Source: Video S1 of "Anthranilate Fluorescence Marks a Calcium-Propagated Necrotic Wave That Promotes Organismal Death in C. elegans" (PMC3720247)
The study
The authors re-examine the natural blue fluorescence of the nematode C. elegans. In healthy young adults it is seen under ultraviolet light in gut granules, lysosome-related organelles of the intestinal cells. It has often been attributed to lipofuscin and used as a marker of ageing. They follow it in individual worms during life and at the end of life, and ask what produces it.

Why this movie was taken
It is part of the basic description of the fluorescence in worms near the end of life. Five wild-type, senescent worms of class C (animals that no longer move away when touched and are near death) are filmed in one field with a DAPI filter set (excitation about 350 nm, emission about 460 nm). Blue is the worms' own fluorescence; no dye or reporter is mentioned. The printed clock (h:min:s) runs from 0 to about 3 h 30 min in the usable frames, although the caption says 5 h. There are 73 frames, so about 3 min apart if evenly spaced. No scale is given.

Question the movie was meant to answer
Does the blue fluorescence of individual old worms change in level or distribution over these hours, and how does any change relate to their movement?

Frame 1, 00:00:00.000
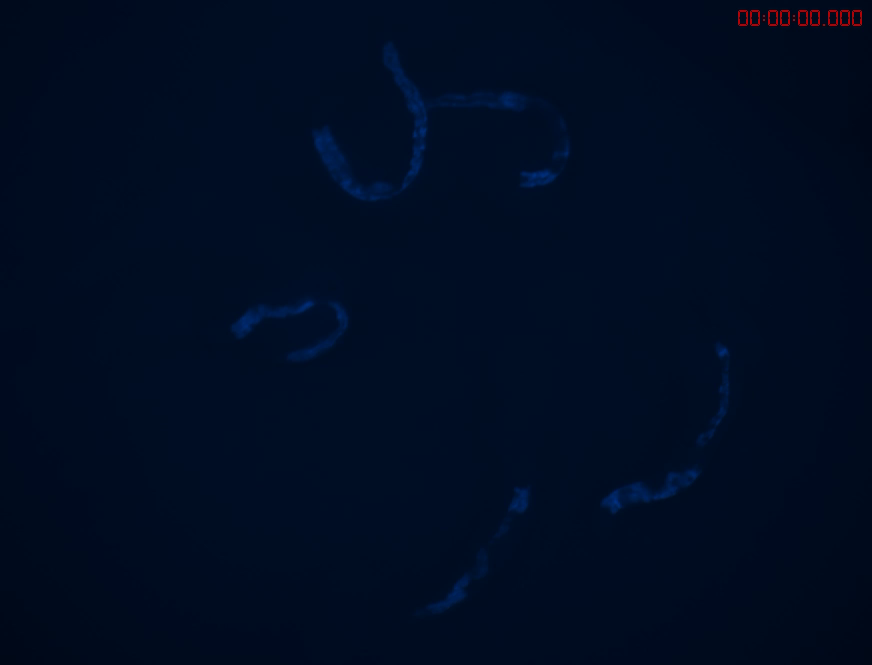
Each of these five worms carries its autofluorescence in the intestine, a tube of 20 large epithelial cells, mostly paired around a lumen, running from behind the pharynx to the rectum. In healthy adults these cells absorb and store nutrients, and pack the fluorescent material into gut granules, acidic lysosome-related organelles bounded by a membrane. Signal therefore reports how much fluorophore there is, where it sits and, possibly, its chemical surroundings, since pH or concentration within a granule could alter its emission.

At the start, the fluorescence is dim and still confined to the gut in all five animals. In places it forms two parallel strips, probably the intestinal walls on either side of the lumen, and the blunt, broader ends are probably the anterior intestine, with the pharynx beyond it unlit. The signal is patchy, with thin, faint stretches that may reflect gut atrophy or displacement by the gonad, both guesses. Individual granules are not resolved.

The worms are senescent, but one frame cannot show whether any still moves. If fluorescence tracks slowly accumulating damage, it should barely change over hours; a rapid rise or spread beyond the gut would instead suggest an acute change, such as granule breakdown, near death.

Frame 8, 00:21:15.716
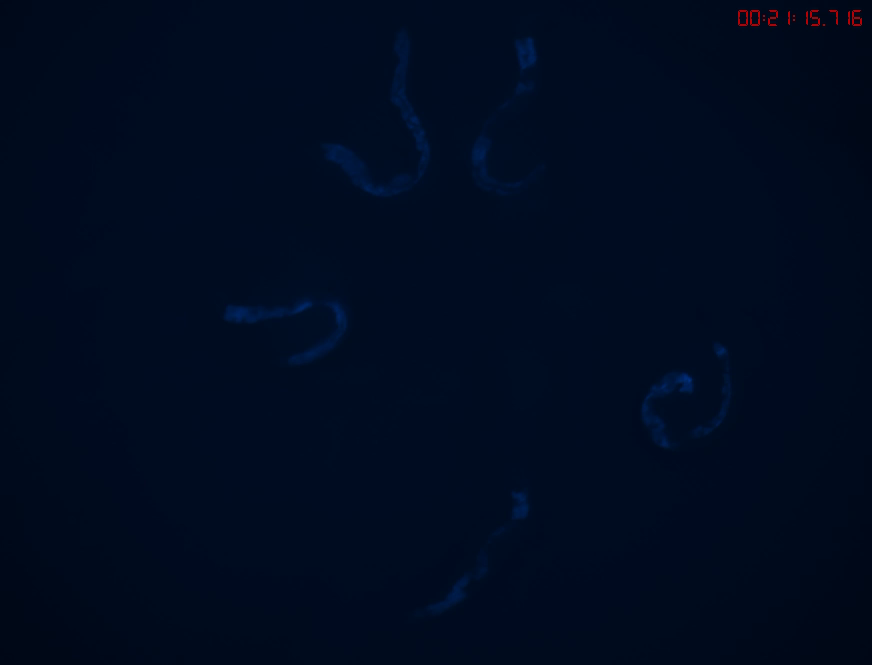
All five worms are alive and still contract body-wall muscle, while their gut fluorescence stays dim and shows no rise. Movement is mostly at the broad end: in the worm at the far right, that end swings inward into a hook by about 6 min while the tail stays anchored, and two others bend it with little change behind. The lowest worm only nods and draws back its blunt end, by roughly half a body width, over a fixed tail. This supports the earlier guess that the broad ends are anterior. Head movement outlasting whole-body crawling is typical of aged *C. elegans*, probably because posterior muscle and its motor control fail first.

The exception lies beside the uppermost worm: after curling, its head leads between 12 and 21 min and a bright gut patch travels round the curve behind it, so the body advances. UV avoidance could prompt some of this.

The signal remains intestinal and fades in all five, by about 15 to 35%, probably through photobleaching, since no worm is spared. Being nearly immobile is therefore not enough to brighten the gut.

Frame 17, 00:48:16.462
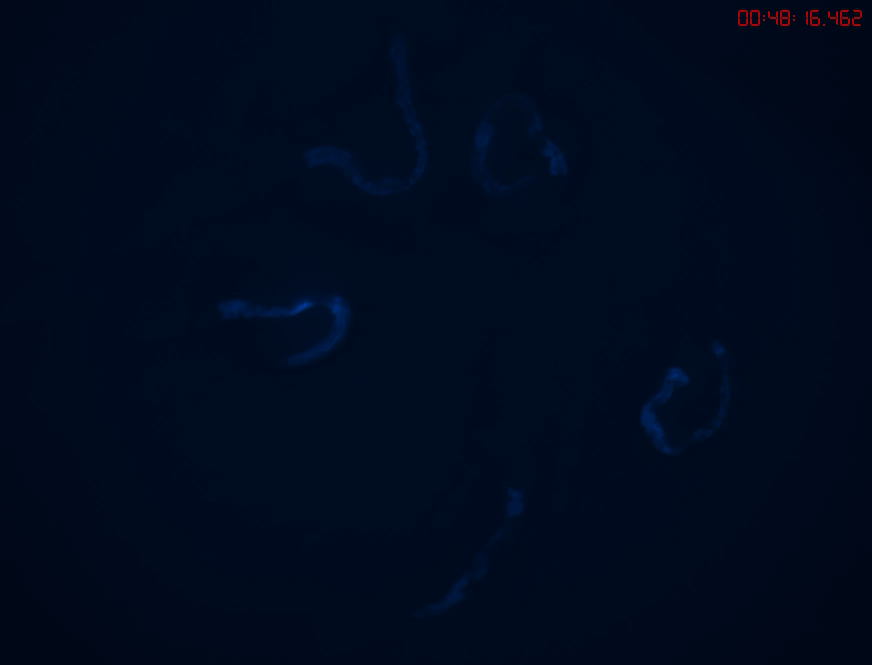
One worm, the hooked animal at the left, has probably begun an acute change in its intestine, and the far-right worm is just starting to follow. In the left worm the gut signal strengthens at the bend from about 27 to 30 min, then on both sides of it, in the adjoining anterior gut and the first part of the narrow posterior limb, while its broad end brightens little. The uppermost, lowest and looped worms hold steady or fade under the same illumination, so a lamp change cannot explain this, and the nearly fixed posture of the brightening region makes a change in overlap unlikely, though a focus shift remains possible.

A rise within tens of minutes is faster than slow build-up of damage would predict. One guess is that gut granules are losing acidity or membrane integrity, which would unquench or release fluorophore already stored there. The signal remains intestinal.

Movement and brightening overlap only loosely. The left worm still shifts its head until about 45 min, well after its gut begins to rise. The far-right head stops bending by about 36 min, and its hooked limb starts to gain signal only at about 42 to 48 min. The looped worm, still dim, folds its head inside the body loop and later swings it outward.

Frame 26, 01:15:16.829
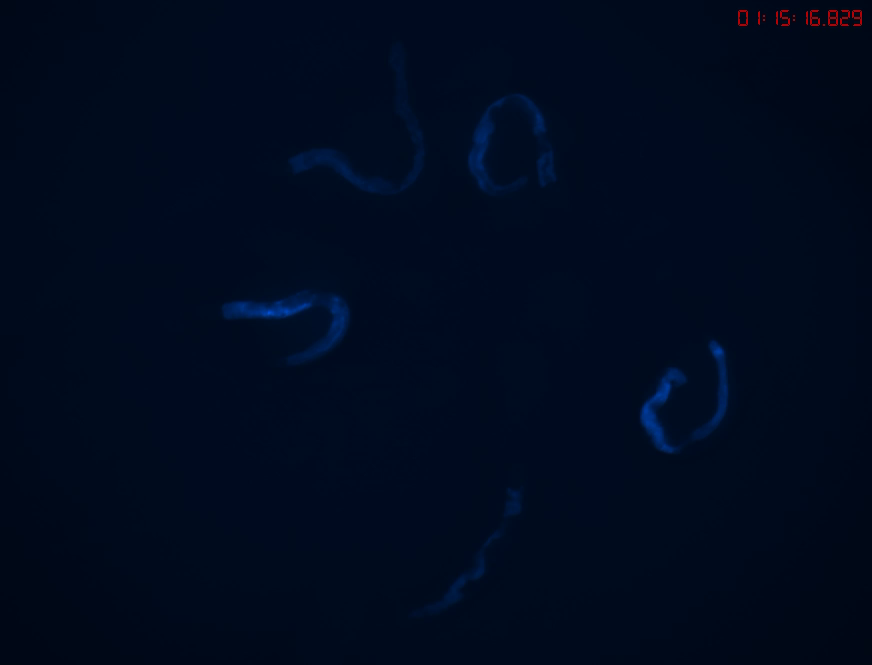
Acute brightening has now spread from the left-hand animal to the others, each starting at its own time, which points to a switch within each animal. The far-right gut gains signal first in its hooked anterior limb, then along the posterior limb to the tail end by about 1 h 12 min, with the stretch just behind the bend lagging. The looped worm resettles its head at about 1 h 06 min as its gut starts to brighten in the loop, first toward the tail, while the straight limb at its head end stays dim. From about 1 h 10 min the broad limb of the uppermost worm and the middle of the lowest worm's strand also begin to rise, both still faint.

In the left worm, the strongest signal extends from the bend into the broad end, which earlier lagged. If the broad ends are anterior, the left and looped guts brighten toward the head, so the origin seems to vary between animals. One guess is that granule failure passes between gut cells, perhaps through gap junctions.

The uppermost worm is still moving its broad end as that gut begins to brighten, whereas the left and far-right worms largely hold their posture and the lowest is almost still. The rise therefore neither waits for full immobility nor follows promptly from it.

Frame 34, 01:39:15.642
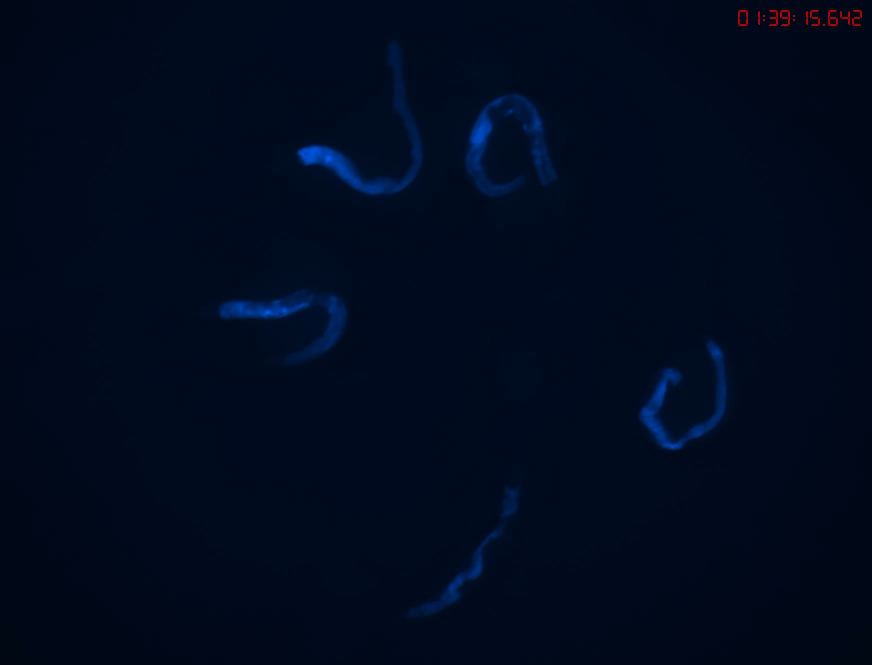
All five intestines are now brightening, each on its own schedule. The uppermost worm, which began faintly before 1 h 15 min, rises most steeply after 1 h 33 min, and its broad, probably anterior gut becomes the brightest in the field while the narrow limb gains much less. Such a strong rise within about 10 min favours unquenching or release of stored fluorophore over new synthesis, though granule failure is still a guess. Its broad end lifts and draws back as it brightens, and the lit gut becomes about 5% shorter. That fits a death contraction of body-wall muscle, which in worms dying of old age often coincides with the fluorescence rise (PMC5863043), though an ordinary active movement is possible.

The lowest worm brightens more modestly, first in the middle of its strand, then from about 1 h 30 min toward the tail, while its blunt front block changes little.

In the looped worm, a mid-body patch intensifies while the gut at the top of the loop turns mottled, suggesting that neighbouring cells are at different stages. The left worm keeps brightening at its blunt front end, an hour after its bend began, and the far-right worm fills in the stretch behind its hook while the rest levels off. Signal remains largely within the gut outline.

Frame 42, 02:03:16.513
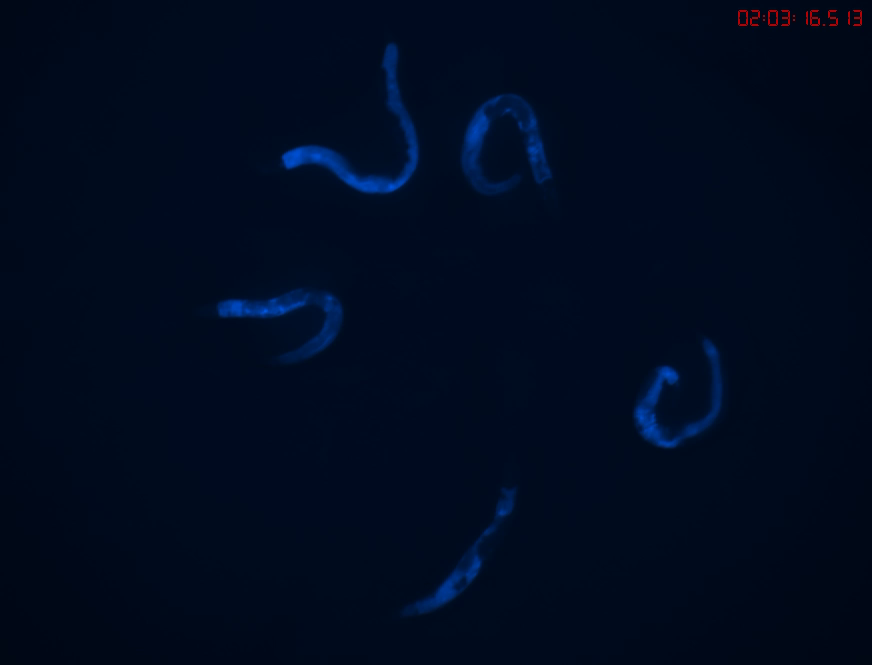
The fluorescence change sweeps along the intestine of the uppermost worm: its broad, probably anterior gut was brightest first, then over about 20 min the signal strengthens through the bend and along the narrow limb, whose whole length rises almost together, while the broad end fades slightly. This progression supports a signal relayed between gut cells. Gap junctions carry calcium waves through the intestine in defecation, and spread of death fluorescence depends on the gap-junction protein INX-16 (PMC3735983), so they are a plausible route here too, though granules simply failing later toward the tail would look similar.

Elsewhere the front of the gut is the last part to respond. The left worm's blunt end, the looped worm's straight limb and the lowest worm's front block all keep brightening after the gut behind them.

A second phase is spread beyond the gut. From about 1 h 51 min, the lowest worm's wavy strand widens in its posterior half to fill much of the body, outlining dark gaps, perhaps gonad or eggs. The far-right worm's hooked limb also broadens, and the looped worm's sharp patch blurs. Fluorophore is probably leaking from dying gut cells.

The uppermost worm's broad end extends again by about 1 h 51 min, then holds, as expected when a death contraction relaxes.

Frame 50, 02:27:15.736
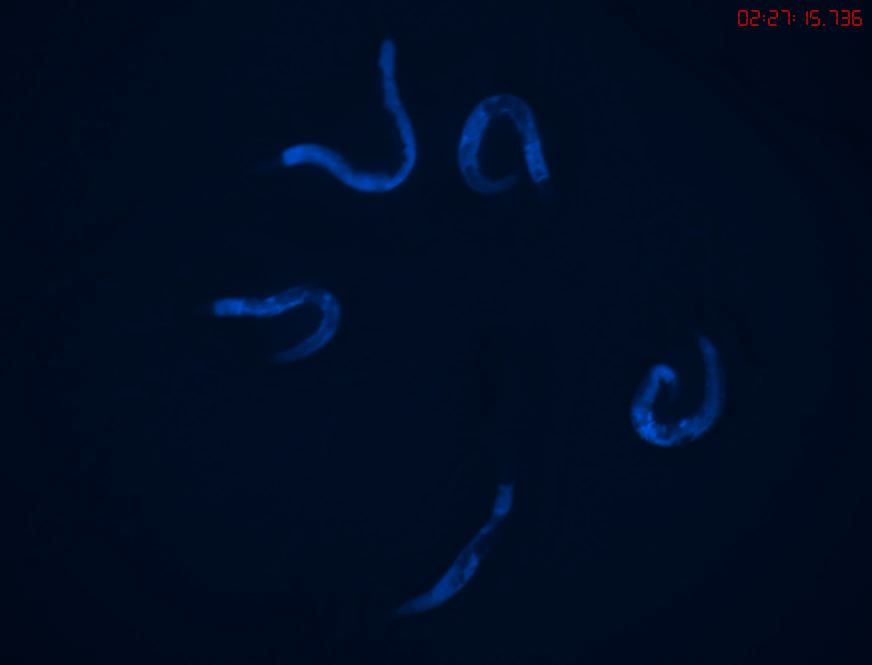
The second phase now dominates: fluorophore spreads from the dying intestine into the surrounding body while release or unquenching is still going on. In the far-right worm, the posterior limb changes from a narrow strand at 2 h 03 min to a band about half as wide again by 2 h 09 min, with no loss of brightness, and mottling extends around the bend. Its total signal rises by about 40% between 2 h 03 min and 2 h 27 min. The gut fronts that lagged also catch up: the looped worm's straight limb and the lowest worm's front block brighten, while the looped worm's earlier intense patch blurs and fades, exposing a darker pocket in the lower loop, perhaps gonad or another excluded tissue.

Spreading while the total still rises fits leakage through failing granule and gut-cell membranes that are still giving up stored fluorophore, better than simple dilution. Tissue swelling could contribute, and a global focus change is unlikely because the far-right worm broadens alone.

The uppermost worm's narrow limb still gains signal as its broad end fades slightly, and the left worm changes little. Their blunt gut ends remain sharply bounded, with only a faint taper beyond, so the junction with the probable pharynx still limits spread. No worm clearly bends, consistent with muscle failure or death, though stillness alone cannot distinguish them.

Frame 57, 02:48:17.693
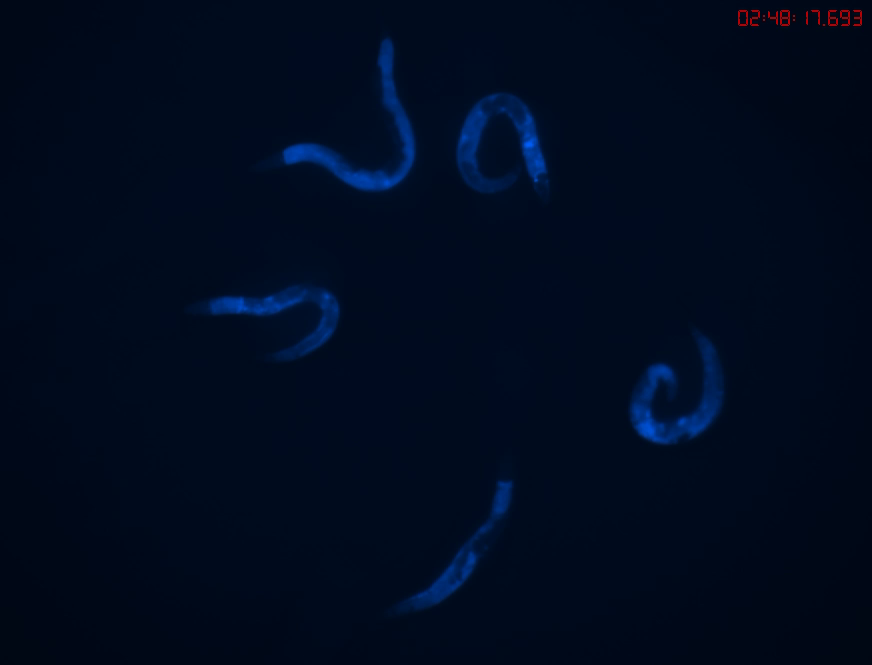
The total signal of most worms now levels off, and the boundary at the gut's blunt end starts to fail. In the left worm, the tapered region beyond that end, probably the pharynx and head, rises from under a tenth to nearly a fifth of the adjoining gut's brightness, and the once sharp edge softens. Leakage past the terminal gut cells is the likely cause. In the uppermost worm the edge still holds, with only a faint taper beyond.

The looped worm changes abruptly. Between 2 h 42 min and 2 h 45 min, while its neighbours stay still, its gut front deforms around a rounded dark pocket, the tapered tip beyond it lights up in outline, and a bright band appears further back in the straight limb. One guess is that the pharynx has been pushed back into a weakened gut front, breaching it and displacing or releasing fluorophore; a sudden collapse or roll of the head would look similar.

The lowest worm's front block continues to brighten and to extend headward, completing its late rise. The far-right worm looks smoother at 2 h 48 min, but its focus is softer in that frame, so this is not evidence that fluorophore has evened out. No worm clearly bends, consistent with death.

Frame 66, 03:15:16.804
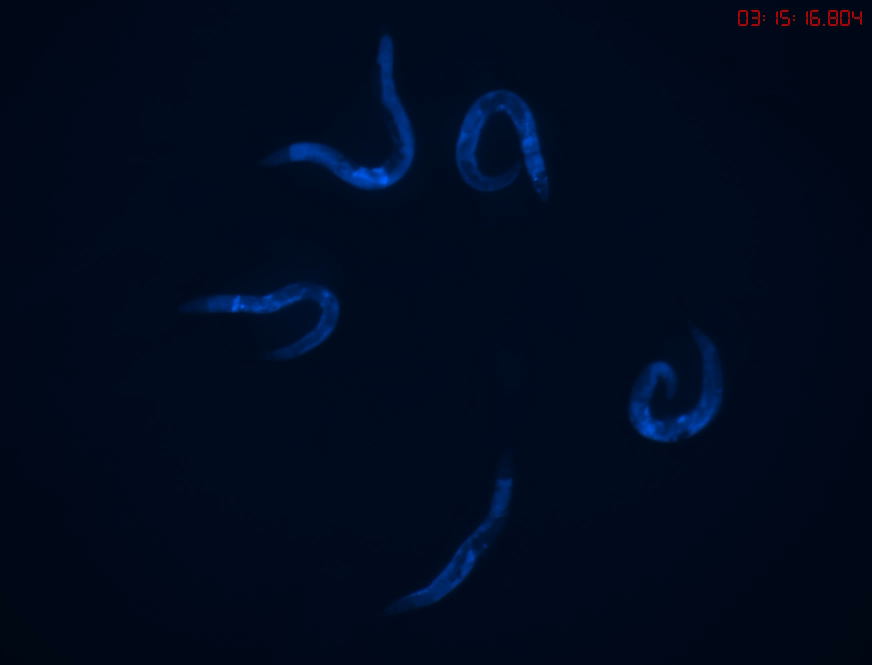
The uppermost worm's intestine now leaks at its front end, as the left worm's did earlier, though its boundary is only partly lost. From about 3 h its blunt gut edge softens and draws back slightly while signal in the taper beyond, probably the pharynx and head, doubles to about a quarter of the adjoining gut's level, so fluorophore is likely passing forward past the terminal gut cells. In the left worm the broad gut dims while its taper brightens, consistent with continued equalisation.

Alongside this, small regions of gut brighten late. In the uppermost worm a patch in the bend grows steadily from about 3 h, and in the left worm narrow bands across the gut sharpen from about 2 h 57 min. These regions lit up with the main wave long before, so a few surviving granules may be failing now, or collapsing tissue may be concentrating fluorophore; folding or a focus shift could contribute.

The looped worm's bright band holds until about 3 h, then subsides, so such late release seems limited. The far-right worm changes little. The lowest keeps a sharp step at its gut front, with only a faint rise beyond it, and no worm bends.

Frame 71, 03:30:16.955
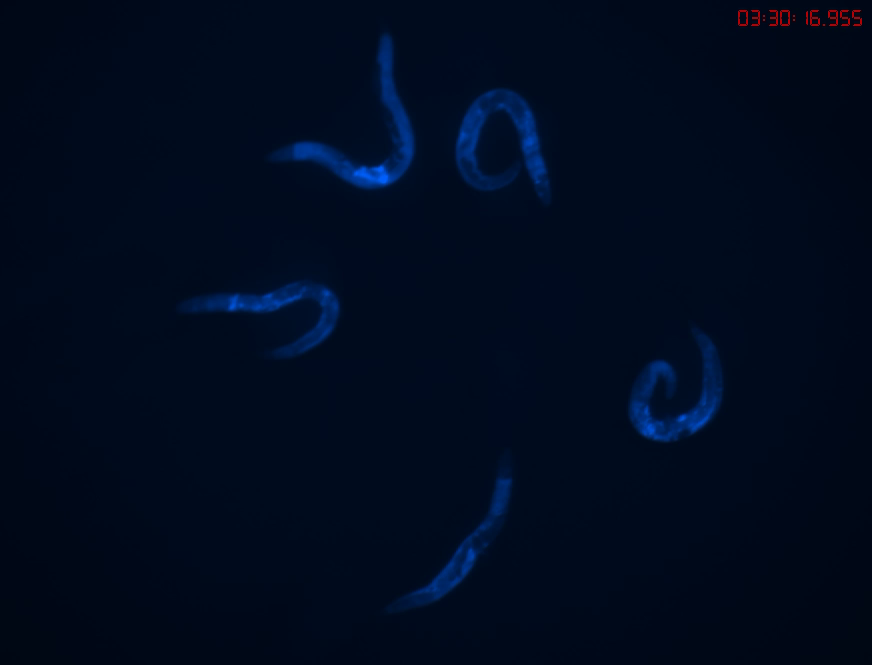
The five intestines are in a late, slow phase: stored fluorophore keeps evening out through the bodies, and no new gut region starts a rise. In the left worm, the probable pharynx and head now reach about 60% of the adjoining gut's brightness, and the uppermost worm's taper fills to about a third, with a softer but still visible step, supporting forward leakage past the terminal gut cells. The looped worm's straight limb loses its bright band. A general softening at about 3 h 24 min reverses within minutes in all five worms, so it is a focus change rather than leakage.

The uppermost worm's bend patch persists and still brightens slightly, which suggests late release or fluorophore concentrated in collapsing tissue. Its gut front draws back very slightly, probably passive shrinkage, and no worm bends.

Over the whole movie, each gut brightened mainly once, at its own time, then spread and levelled off. Because active movement largely ceased around each rise, this looks more like a death-associated event than gradual ageing. That agrees with worms followed individually for life, in which blue signal rises almost only near death (PMC4931842), although death was not tested directly here.

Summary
The intestine of each senescent worm holds a store of blue fluorophore in gut granules and, near death, lights up in one main episode. Through the first 20 min all five guts stay dim and fade by about 15 to 35%, while all five worms still move, mostly at the head. The left worm then brightens from about 30 min, the far-right from about 45 min, the looped from about 1 h 05 min, and the uppermost and lowest from about 1 h 10 min. Displayed brightness rises roughly three- to sixfold. In the uppermost worm the rise begins in the probable anterior gut and reaches the tail end over about 20 min, and its front briefly shortens as it brightens.

From about 1 h 51 min, signal spreads into surrounding tissue. Total signal keeps rising until about 2 h 30 min, then levels off in most worms while peak brightness slowly falls. After about 2 h 45 min it also enters the probable pharynx and head of some worms. A rise this fast fits release or unquenching of stored fluorophore, followed by leakage from failing gut cells. Other work attributes it to anthranilates freed from gut granules during gut-cell necrosis (PMC5863043); here neither granules nor membranes are resolved.

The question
Yes, both level and distribution change, and the movie shows this clearly. Every gut is dim at 0 min. At 48 min the left worm has clearly brightened and the far-right is starting, by 1 h 39 min all five have, and by 2 h 48 min and 3 h 30 min signal extends more widely through the bodies. Neighbours under the same lamp changed at different times, so illumination cannot explain the rises.

The link to movement is answered only partly. Active bending largely ceases around each rise, but not in a fixed order: the far-right head stopped about 10 min before its gut brightened, whereas the left and uppermost heads still moved after theirs began. The lowest worm was almost still well before brightening. Immobility alone therefore does not predict the rise, and death itself was not tested.

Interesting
1. The rise travels along the gut, but mostly not from the head. It runs head to tail only in the uppermost worm. It starts just behind the front end in the far-right worm, and at mid-body or further back in the left, looped and lowest worms, whose gut fronts light up last. In worms dying of old age, head-to-tail waves made up only 46%, with reverse, mid-body and mixed waves more common than in the young (PMC5863043). I am fairly sure of these origins. Since spread depends on the gap-junction protein INX-16 (PMC3735983), calcium imaging in old worms could show whether mid-body starts are also calcium waves.

2. All five onsets fall within about 45 min, although class C worms usually take 1 to 3 days to die (PMC5863043). Repeated ultraviolet exposure or shared handling may have hastened death, or the worms were chosen very close to it. Confidence is moderate with five animals. Varying the light dose, with unexposed siblings scored for death, would separate these.

3. The front end of the gut delays leakage: the left worm's head fills to about 60% of the adjoining gut, the uppermost's to about a third, and the looped worm's front gives way within 3 min, while the lowest still shows a sharp step at 3 h 30 min. Terminal gut-cell membranes or junctions may outlast other barriers. I am moderately sure; membrane and junction reporters with a dead-cell dye would test it.

